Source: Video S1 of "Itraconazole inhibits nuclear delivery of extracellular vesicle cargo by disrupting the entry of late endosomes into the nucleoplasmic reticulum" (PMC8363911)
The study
The authors use cultured human cells to study how material carried by extracellular vesicles travels through late endosomes towards the nucleus, and test what the antifungal drug itraconazole and related compounds do to this route.

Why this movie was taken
It belongs to a live-imaging set comparing late endosomes in cells given solvent only (DMSO), itraconazole or hydroxy-itraconazole (drugs at 10 µM) for 5 h. From file order this is probably the DMSO control, but no treatment label is visible and this is unsure. SW480 human colon cancer cells express ER-GFP (green; peripheral endoplasmic reticulum and nuclear envelope, including its invaginations) and Rab7-RFP (red; late endosomes). No vesicles are described as added. Single panel, one optical section (0.2 µm), one frame every 20 s for about 5 min; printed clock 00:00 to 04:40 (min:s). Scale bar probably 5 µm, as in the matching figure.

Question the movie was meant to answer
Where are Rab7-RFP late endosomes relative to the nuclear envelope and its invaginations, and do they move over time?

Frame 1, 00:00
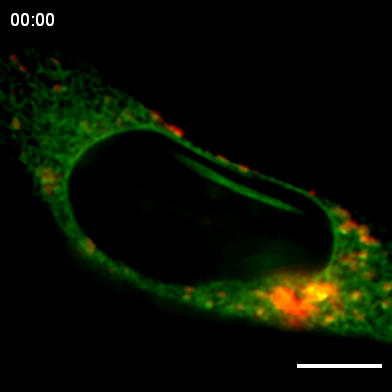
This SW480 cell sorts endocytosed cargo through late endosomes, marked by Rab7-RFP, within an ER-GFP-labelled endoplasmic reticulum that is continuous with the nuclear envelope. From other work, Rab7 effectors couple late endosomes to dynein for inward travel or to kinesin for outward travel along microtubules, and also tether them to the ER. Earlier studies proposed that an ER protein, VAP-A, with ORP3 and Rab7, lets late endosomes enter nuclear envelope invaginations, bringing vesicle cargo close to nuclear pores. Itraconazole, but not hydroxy-itraconazole, is reported to break this complex (PMC10415338). The experiment asks whether the drugs alter this positioning; which treatment this cell received is not shown.

At the start, most Rab7 signal sits in a large cluster against one end of the nucleus, probably where late endosomes gather near the microtubule-organizing centre, though no marker confirms that. Smaller endosomes are scattered through the reticular ER, and a few lie in the thin cytoplasm flanking the envelope. A long ER-GFP strip inside the nuclear outline is probably an invagination or fold cut lengthwise, its link to the envelope outside this section. It holds no clear Rab7 signal here. Where the markers overlap, ER and endosomes are close, but light microscopy cannot prove contact, and one still frame cannot show movement.

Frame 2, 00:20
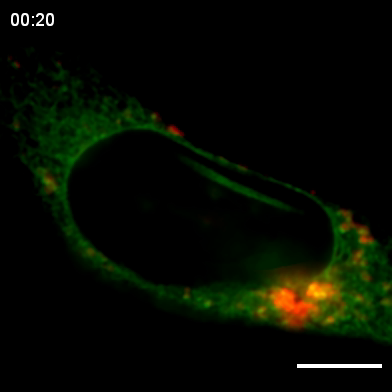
The late endosomes behave as two populations over these 20 s. The large Rab7 cluster stays against its end of the nucleus, and its two lobes keep their positions while the gap between them becomes clearer. That suggests these endosomes are held together, probably by tethering or balanced motor pulling, though the movie cannot say which.

The smaller endosomes shift more. In the cytoplasm beyond the nuclear end, the group nearest the envelope thins out, leaving a few endosomes farther away, while those along the cell edge shift only slightly. In the thin cytoplasm of the nuclear flank, two Rab7 spots hold their positions but fall to about a third of their brightness. Motor-driven endosomes could cross several micrometres between frames, so a missing or fading spot may have moved away or left this thin section. Here the ER now shows strands and gaps beside the envelope, consistent with its constant remodelling.

The invagination persists, still without clear Rab7 signal. Both markers also dim together across the whole cell by about a quarter to a third with no added blur, so that part of the change is image brightness or bleaching rather than Rab7 leaving membranes.

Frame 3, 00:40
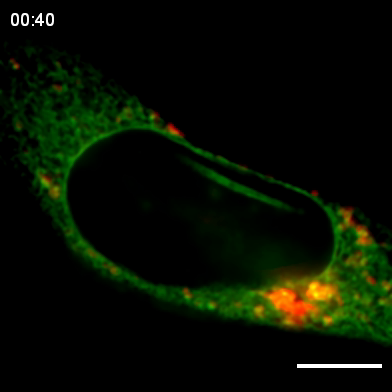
The late-endosome cluster remains anchored beside the nucleus, with its outline almost unchanged since the start. Its two Rab7-rich lobes keep their places. The taper of the larger lobe along the nuclear side and the thin tail of the smaller lobe into the cytoplasm were both present at 00:00 and show clearly again, so they are standing extensions lasting at least 40 s. They could be rows of endosomes along microtubules or membrane tubules under tension, but 20 s sampling cannot tell which.

Beyond the nuclear end, the small endosomes regroup over a few tenths of a micrometre, and none can be followed on a long run. That fits tethering or brief back-and-forth motor pulling, although faster trips between frames would be missed. The ER beside them also reshapes, with one gap near the envelope closing.

Endosomes outside the nuclear flank stay put, and the invagination still shows no clear Rab7. Both markers brighten together across the cell without becoming sharper, so the brighter endosomes here need not carry more Rab7, and the earlier dimming was not all bleaching.

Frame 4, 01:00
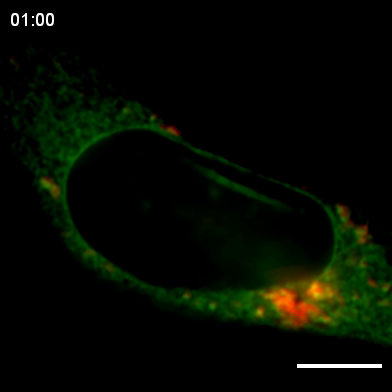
The late-endosome cluster stays docked beside the nucleus, but its parts rearrange. The smaller lobe keeps a compact Rab7-rich core near the envelope while its outward side fades, and the larger lobe breaks into a grainier mass. A nearby endosome stretches toward that lobe, as if being pulled or joined by a neighbour, though fusion cannot be shown here. The endosomes forming these lobes probably jostle individually within a tethered or motor-balanced group.

Beyond the nuclear end, the group near the envelope fades to about one clear endosome, while its outer neighbours barely move. Along the nuclear flank, a faint Rab7 spot lies about 0.7 µm from the previous one, consistent with a short glide beside the envelope if it is the same endosome. Two other flank spots seen since the start are now almost gone, so those endosomes have moved off or left the section.

The invagination persists without clear Rab7. Both markers dim together across the whole cell with no added blur; the thin flank envelope looks patchy because its weak signal falls toward black, so the gaps need not mean rupture.

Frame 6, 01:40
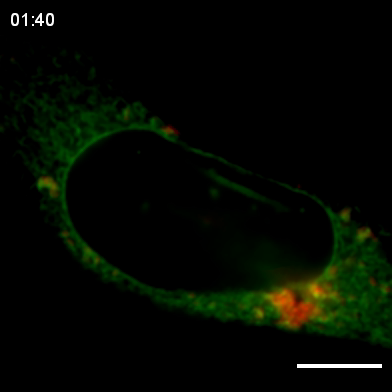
The late endosomes keep their perinuclear address while each one moves only a little, as expected if tethers or opposing motors hold them in place. The larger Rab7 lobe shortens its tapered nuclear-side tip and outward extensions around a deeper notch, so those extensions, which lasted about a minute, were probably transient. The smaller lobe shrinks, while a Rab7 spot sharpens against the neighbouring envelope; it may have come from the lobe or risen into focus.

Along the flank, the faint endosome shifts about 0.4 µm farther from the cluster end, then pauses, consistent with a brief motor-driven step. At the cell edge, endosomes change shape in place and show relatively more ER-GFP overlap, perhaps from ER wrapping, although uneven Rab7-RFP bleaching could look similar.

The long invagination still lacks clear Rab7. Faint ER-GFP dots elsewhere inside the nuclear outline could be invaginations cut crosswise. A dim Rab7-like patch there has kept exactly its brightness and shape since 00:00, while Rab7-RFP elsewhere has dimmed strongly, so it is probably a residue of image processing, not an endosome.

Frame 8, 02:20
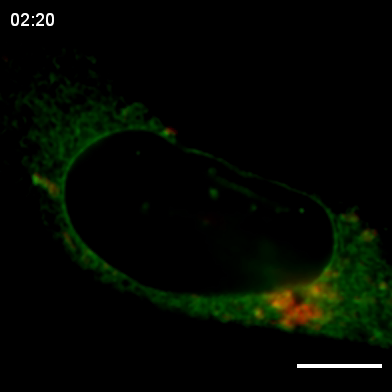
The late endosomes stay gathered beside the nucleus, but the group loosens. The larger Rab7 lobe partly separates into an envelope-side mass and a spreading outer mass, while the smaller lobe becomes dimmer and more diffuse around a small core. The nearby envelope-side spot now resolves as two, either neighbours separating or another endosome entering the section. Small opposing motor pulls within a tethered group could produce this.

At the opposite end of the nucleus, a curved endosome group first breaks into pieces, then lines up as a strip reaching about 0.5 µm farther from the envelope. That suggests outward pulling along a microtubule, though fission is unproven. The faint flank endosome pauses, then is missing from this section.

The long invagination fades while several intranuclear ER-GFP dots sharpen in place, so the section has probably shifted relative to the nucleus; the persistent dots strengthen the crosswise-invagination reading. The dim Rab7-like patch inside the nucleus stays fixed and does not bleach with the other Rab7 signal, so it still does not behave like an endosome.

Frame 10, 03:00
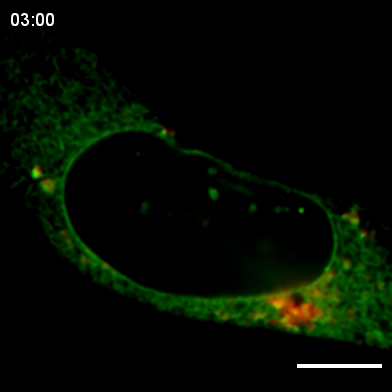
The late endosomes keep regrouping locally without leaving their neighbourhoods. At the nuclear end opposite the large cluster, the strip holds for 20 s, then resolves into two compact bodies with an ER-free gap between them. Both shift about 0.4 µm in much the same direction and stay about 1.0 µm apart, while the Rab7 bridge between them thins out. The strip was therefore probably linked neighbours moving together as their bridge retracted, though fission remains possible. An endosome at the cell edge also stretches, then appears as two pieces.

In the cluster, the envelope-side mass shrinks while the outer mass persists. The notch sharpens into a round gap about 0.8 µm wide lacking both markers, perhaps a vacuole or lipid droplet that the endosomes pack around. Near the envelope, another endosome brightens almost in place, probably rising into the section. On the flank, a faint spot shows for one frame at 02:40, about 0.8 µm back toward the cluster from where the earlier one vanished; it may be the same endosome reversing.

The flank envelope reads as continuous when both markers brighten together, which argues against rupture. The established intranuclear dots stay in place and show no clear Rab7 entry.

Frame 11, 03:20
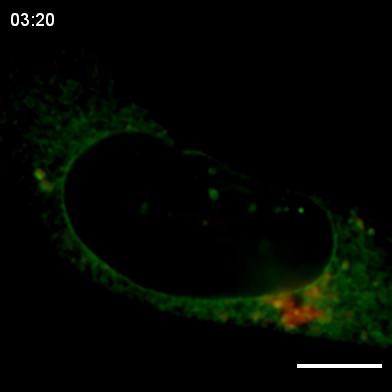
The late endosomes remain gathered beside the nucleus but exchange places within the cluster. The outer Rab7 mass draws back slightly from the marker-free gap while staying continuous with the envelope-side mass, and across the gap the compact remnant of the smaller lobe stands out more clearly. The gap keeps its place and its width of about 0.8 µm in the ER, so it behaves like an obstacle that the endosomes pack around.

At the opposite end of the nucleus, the two separated bodies draw closer by about 0.3 µm and Rab7 signal again bridges them. This reversal favours linked or tethered neighbours over completed fission. At the cell edge, one endosome group shifts about 0.5 µm outward and lengthens, and a second shifts less and shrinks, while the nearby envelope stays put, suggesting local pulls rather than movement of the nucleus.

The pair of Rab7 spots beside the far flank disappears within 20 s, moved away or out of the section. Both markers dim together across the cell, which makes the weakening flank envelope look patchy again; that flank is leaving the section. The intranuclear ER-GFP dots hold their positions, without clear Rab7 entry.

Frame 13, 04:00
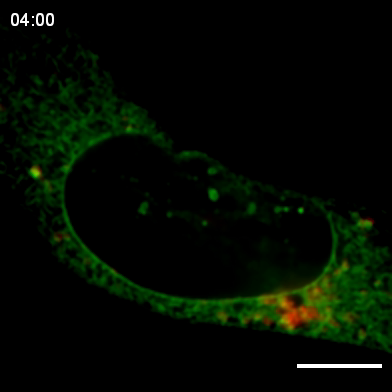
The late endosomes near the cluster form a dotted trail along the nuclear end. One small endosome first elongates toward the cluster, then a second Rab7 spot fills the space beside it while the original stays put. That fits neighbours sharing a microtubule, a tubule being pulled out, or an endosome rising into focus. The cluster resolves into compact masses around the persistent marker-free gap, so it remains gathered while its members rearrange.

At the cell edge, one Rab7 group disappears first. The other holds, then shifts about 0.4 µm outward and stretches; its Rab7 rim is offset from ER-GFP, possibly from movement between channel exposures. At the opposite end of the nucleus, the outer body edges away by about 0.2 µm and the inner one fades, but a faint Rab7 tail still spans between them, so the two may remain linked.

A patchy ER network now spreads inward from the nuclear flank, and the flank outline is indented. The section is probably grazing the nuclear surface there. The established intranuclear dots stay fixed as this happens, as tubular invaginations running down from that surface would, still without clear Rab7 entry. Both markers also brighten together, which makes the network easier to see.

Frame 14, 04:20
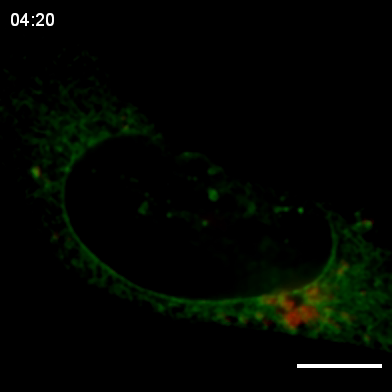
The late endosomes stay docked in the cluster while their trail along the nuclear end breaks up. The middle Rab7 spot fades, and the two farther spots draw about 0.2 µm together into a compact pair. That suits a brief encounter between neighbours better than a lasting shared tubule, although the missing endosome may have left the section. In the cluster, the two outer masses round up and separate more clearly, still packed around the marker-free gap. Small endosomes in the cytoplasm beyond hold still to within about 0.1 µm, so they too seem tethered or paused over these 20 s.

At the cell edge, an ER-GFP strand now reaches the endosome, perhaps an ER tubule in contact with it. This endosome barely moves yet keeps its Rab7 rim on the same side, so my suggestion of movement between exposures is less likely than channel misalignment or side-by-side membranes.

The intranuclear ER-GFP dots hold position; one has a faint Rab7 edge, too weak to show entry. Both markers dim together across the cell, which hides much of the ER network over the nucleus without showing that it has gone.

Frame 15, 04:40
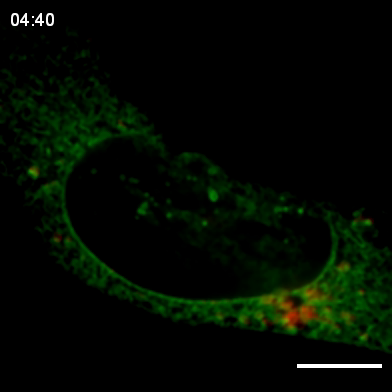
The late endosomes end the movie still docked beside the nucleus, with movement mostly confined to rearranging among neighbours. In the cluster, the two outer Rab7 masses pull in slightly and the gap between them widens, while the marker-free gap holds its place. The compact pair at the nuclear end stays together but swings to lie more across the envelope, as two tethered bodies would if one were tugged; an unresolved exchange of neighbours could look the same. At the opposite end, the outer body steps about 0.2 µm farther out and no Rab7 bridge to its faint partner is visible, so the link has broken, thinned or left the section.

At the cell edge, the ER strand resolves into two pieces with Rab7 signal stretched between them. Its Rab7 is therefore not a fixed rim, which weakens channel misalignment as the whole explanation and favours ER and endosome reshaping side by side.

ER network now covers much of the flank side of the nucleus, so the section is probably close to the nuclear surface, and some puncta there could be ER lying over the nucleus. The established dots stay fixed, and the faint Rab7 edge remains faint: this section shows persistent perinuclear docking, but no clear entry into an invagination.

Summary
Late endosomes carry endocytosed cargo, with their position set by opposing microtubule motors and ER tethers (known from other work). In this SW480 cell, Rab7-RFP endosomes kept a large cluster against one end of the nucleus from 00:00 to 04:40. Its two lobes reorganized into several masses around a gap lacking both markers, clearest after 03:00, although the ER-poor spot was in the same place from the start. Smaller endosomes mostly shifted 0.2–0.5 µm between nearby frames. One faint flank spot may have glided about 1.1 µm along the envelope between 00:40 and 01:20; 20 s sampling would miss faster runs. A pair at the nuclear end drew together by 04:20 and swung across the envelope by 04:40. At the opposite end, two bodies parted, rejoined and parted again. Tethering or balanced motor pulling probably explains this local movement, but neither was measured. Peripheral ER reshaped throughout. The long ER-GFP invagination was clear until 01:00 and faded by 02:20, as intranuclear dots sharpened; by 04:00 an ER network appeared over the flank side of the nucleus. The section had probably drifted to graze the nuclear surface. Some dots may be crosswise invaginations, others ER over the nucleus. Rab7-RFP declined steadily, mainly through bleaching. The brighter images at 00:00, 00:40, 03:00, 04:00 and 04:40 are whole-image steps in both markers without sharper detail, so they carry no biology.

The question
The movie answers this partly. Most late endosomes lie outside the nucleus, with a persistent cluster beside the envelope (00:00 to 04:40) and smaller ones along it and in peripheral cytoplasm. They do move, but mostly rearrange locally (compare 01:00, 02:20 and 04:00). None clearly enters an invagination: the long strip lacks Rab7 at 00:00 and 01:00, and later dots show at most a faint edge. A dim intranuclear Rab7-like patch keeps nearly the same brightness and place throughout while other Rab7-RFP bleaches, so it is probably an image residue and not an endosome. Entry would be recognizable: in another SW480 cell of this set, compact Rab7 signal lies within an invagination around 00:20–01:20 and again at 03:00 and 04:00. One drifting section cannot exclude entry elsewhere here, and without a confirmed treatment for either cell, the difference says nothing about drug effects.

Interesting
1. Endosomes pack around a gap of about 0.8 µm that persists while they rearrange. It could be a lipid droplet or a vacuole without Rab7. I am fairly sure of the gap, unsure of its identity. A neutral-lipid dye, a LAMP1 marker and a fluid-phase tracer would distinguish these.

2. ER and an endosome at the cell edge reshape together: an ER strand reaches the endosome at 04:20, then Rab7 stretches between two ER pieces at 04:40. This could reflect contact-guided tubulation or fission. Confidence is low, because channel offset could contribute. Near-simultaneous two-colour super-resolution, with ER-tether depletion, could test it.

3. The nuclear flank develops a kink by 02:20 and an apparent notch by 04:00, roughly in line with the earlier invagination, just as surface ER comes into the section. The simplest reading is a groove in the nuclear surface, with the strip as its deeper part and the fixed dots as tubular branches; real deformation is less likely because the section was drifting. The notch is clear, its cause is not. Fast z-stacks with a lamin marker would separate these.

